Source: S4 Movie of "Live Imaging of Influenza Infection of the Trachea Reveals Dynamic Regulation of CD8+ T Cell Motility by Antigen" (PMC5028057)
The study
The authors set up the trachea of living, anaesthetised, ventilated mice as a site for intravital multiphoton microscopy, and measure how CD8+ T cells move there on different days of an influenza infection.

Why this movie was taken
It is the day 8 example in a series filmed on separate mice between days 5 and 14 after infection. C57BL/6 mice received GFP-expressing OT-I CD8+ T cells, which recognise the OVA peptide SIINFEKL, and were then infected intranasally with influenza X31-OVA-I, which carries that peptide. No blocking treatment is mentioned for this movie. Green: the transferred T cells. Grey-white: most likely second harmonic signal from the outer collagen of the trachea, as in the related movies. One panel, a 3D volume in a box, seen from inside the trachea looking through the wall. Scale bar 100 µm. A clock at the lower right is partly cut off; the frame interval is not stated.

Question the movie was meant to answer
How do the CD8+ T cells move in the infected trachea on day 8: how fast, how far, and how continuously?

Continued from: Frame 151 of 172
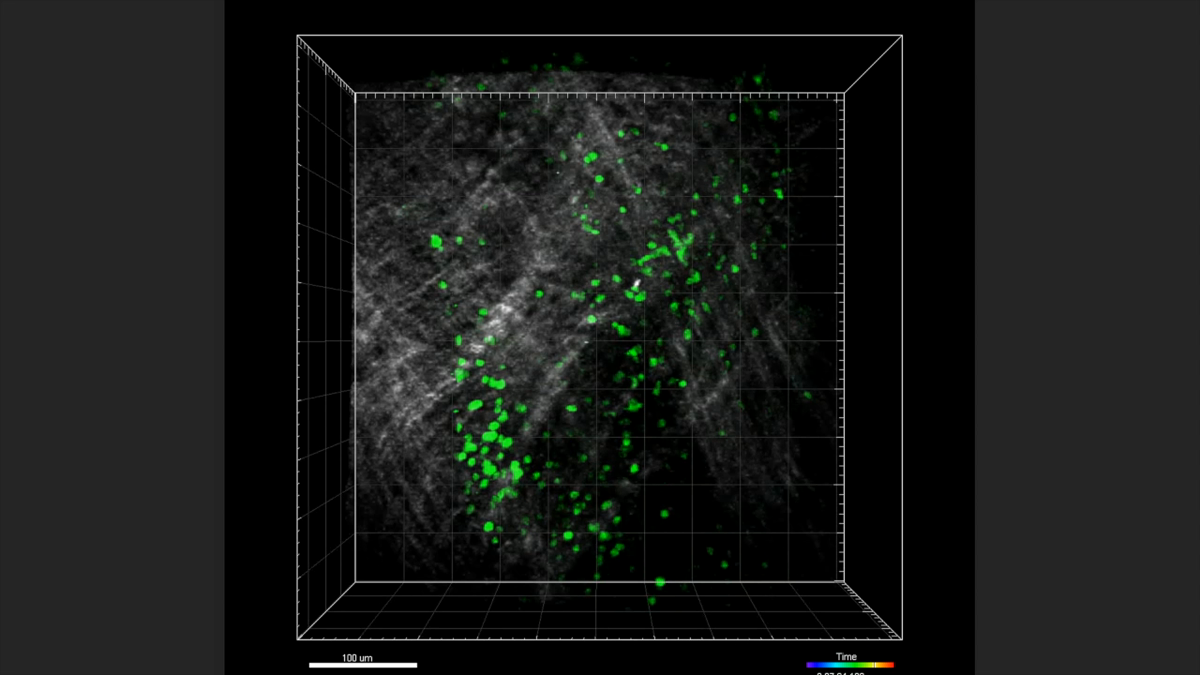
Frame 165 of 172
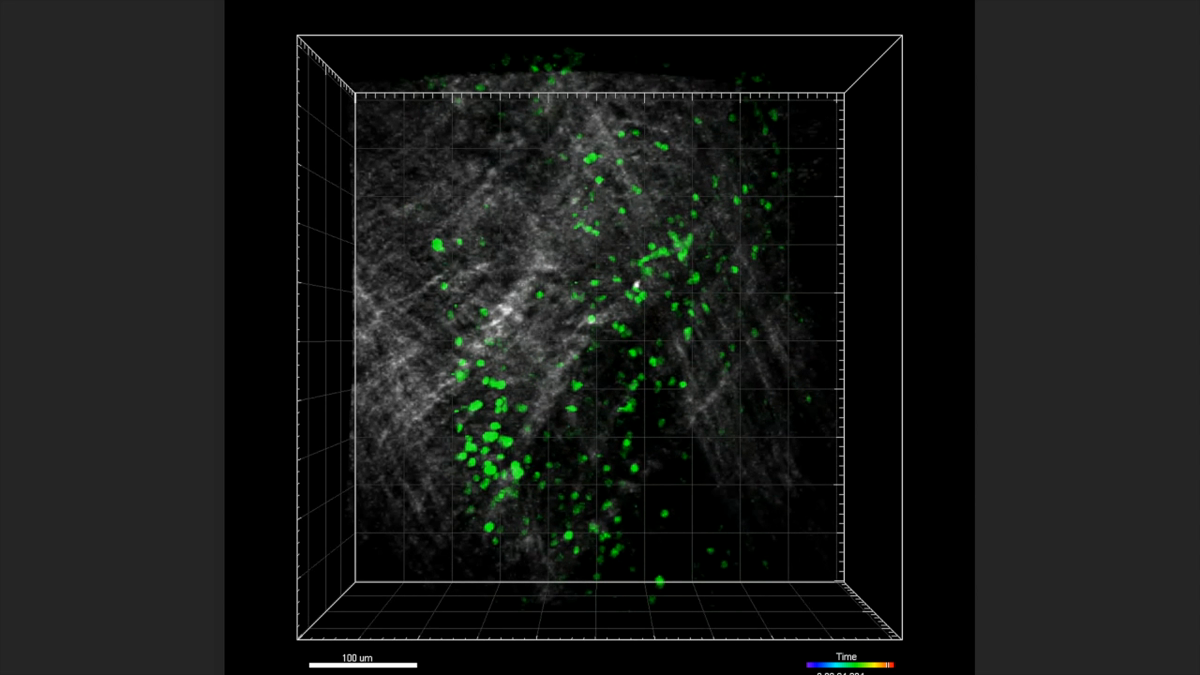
The T cells again mostly hold position, and the clearest travel is at the collagen edge of the dark gap. There, what is probably one cell emerges and moves about 20 µm into the gap, nearly all of it in under 3 min, at about 7 µm per minute, and then pauses. At the upper edge of the imaged volume, a row of GFP-positive cells brightens together in one step and stays bright. The same cells were already there, dimmer and in the same places, so a small shift in depth is likelier than new arrivals.

Inside the dark gap, the branched body from the last step first spreads into several lobes, then parts into compact bodies, and is lobed again at the end. Earlier I read its 20 µm shift as one cell's step; these changes make touching neighbours a stronger alternative.

Over the collagen, a rounded cell moves about a cell width to join an elongated neighbour. Together they make a chain about 25 µm long that then shows separate lobes, so this is at least two cells in line. The star-shaped cluster, its arm and the dense group persist, showing stable groups beside local movement. What retains them remains unlabelled.

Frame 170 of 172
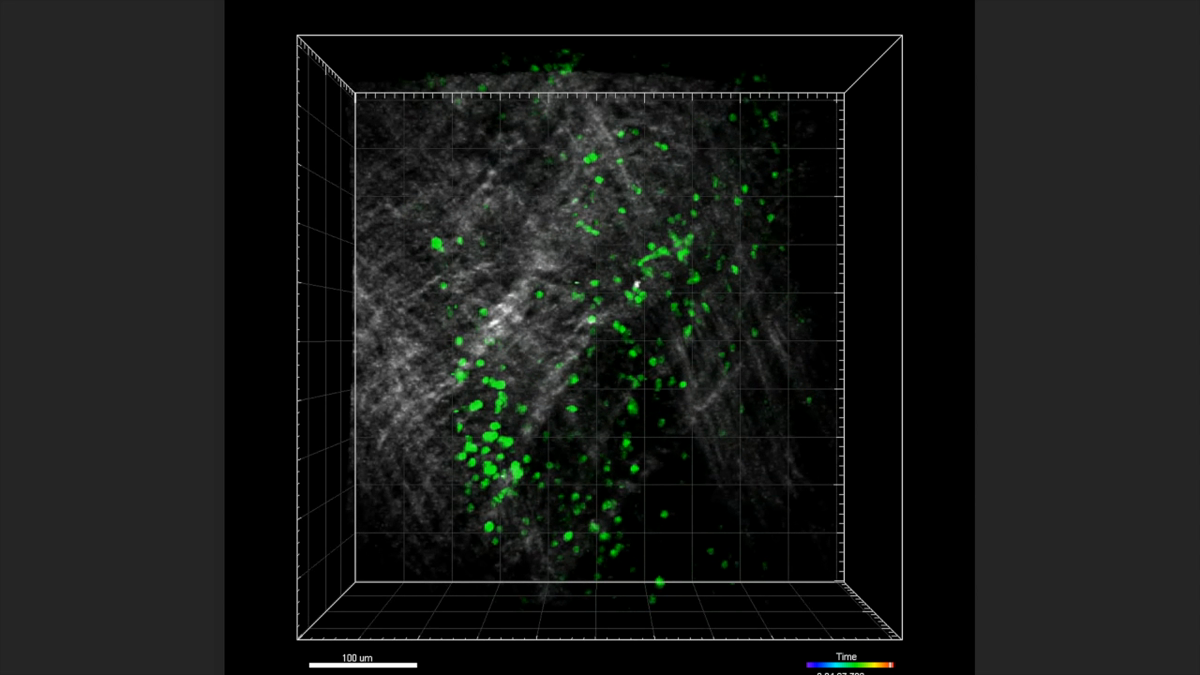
The T cells end the filmed period much quieter than they began it. In this last step of about 83 s, only about 3% of the cells that can be paired shift by more than 5 µm, against about 30% in the first comparable step. Shape change continues. Inside the dark gap, a lobed body draws into a compact one within about a cell width, while a neighbour spreads sideways into faint lobes. This is probably protrusion and retraction in place, though touching cells joining or parting could look the same. The dense group keeps its arrangement.

Over the collagen, the chain is still divided into separate lobes at nearly the same length and place, which supports the reading that several cells lie in line. The star-shaped cluster keeps its core and arm, both slightly thinner.

Persistent groups with active members fit local retention better than inert cells. In this volume, day 8 movement looks intermittent, with short runs between long holds, and the holds come to dominate as filming goes on. What holds the cells remains unlabelled.

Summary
On day 8, effector CD8+ T cells search the infected trachea by crawling and touching cells. In other work, SIINFEKL on H-2Kb triggers their killing and cytokine release. Here, well over a hundred GFP-positive OT-I cells already occupy the wall at frame 62. The visible half of the clock fits one volume every 83 s, about 34 min in all.

Cells at the star-shaped cluster rearranged early: its solid core loosened by frame 75, gathered a clump by 101, then left a narrow arm from 118 to 170. The dense group beside the collagen kept its layout, although its cells changed shape and contacts. A few cells ran further: about 18 µm (frames 75–84), about 40 µm into the dark gap (101–118), and about 40 µm along fibres (123–145).

Movement fell steadily. About 30% of paired cells shifted more than 5 µm per step at the start, and about 3% at the end. Collagen texture stayed equally stable throughout, so the fall is not a display effect.

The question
How fast: the average paired cell moved about 2.4 µm per minute over the first four steps and 0.7 over the last eight, while followed runs reached 6–8. These are flat projections, and steps above about 14 µm were not linked. How far: most recognisable cells stay within about a cell width, with exceptions of 18–40 µm. How continuously: intermittently. The gap cell travelled 40 µm, ran about 14 µm more, then stopped almost completely. A single average hides the slowing. One volume cannot show how day 8 differs from other days, but related work finds that most cells on day 8 are slower than 2 µm/min and confined [PMC7444504].

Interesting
T cell activity falls about tenfold during filming. I am confident of the decline, not its cause. Companion movies from days 7 and 9 show no comparable fall, so it is not inevitable in this preparation. Antigen arrest is possible, yet in related work blocking SIINFEKL–H-2Kb slowed the cells on days 7–9, whereas pertussis toxin sped them up on day 8, which points to chemokine receptors [PMC7444504]. Cooling, light damage or poor oxygen supply could also act; low oxygen slows T cells in tumours [PMC6423744]. Vary laser dose while monitoring temperature, blood flow and oxygen.

The dense group holds rounded cells in place, while the star-shaped cluster contains elongated, rearranging ones. The rotating view of what appears to be this same field shows both within one band on the airway side of the collagen, so separate layers look less likely than different local signals. That is a guess. Label epithelium, vessels and virus, and add a calcium reporter.

One cell ran along fibres, but most cells lie off the collagen sheet, so guidance by it can concern only a few. Confidence is low. Compare 3D track angles with local fibre angles, then block collagen-binding integrins such as CD49a.

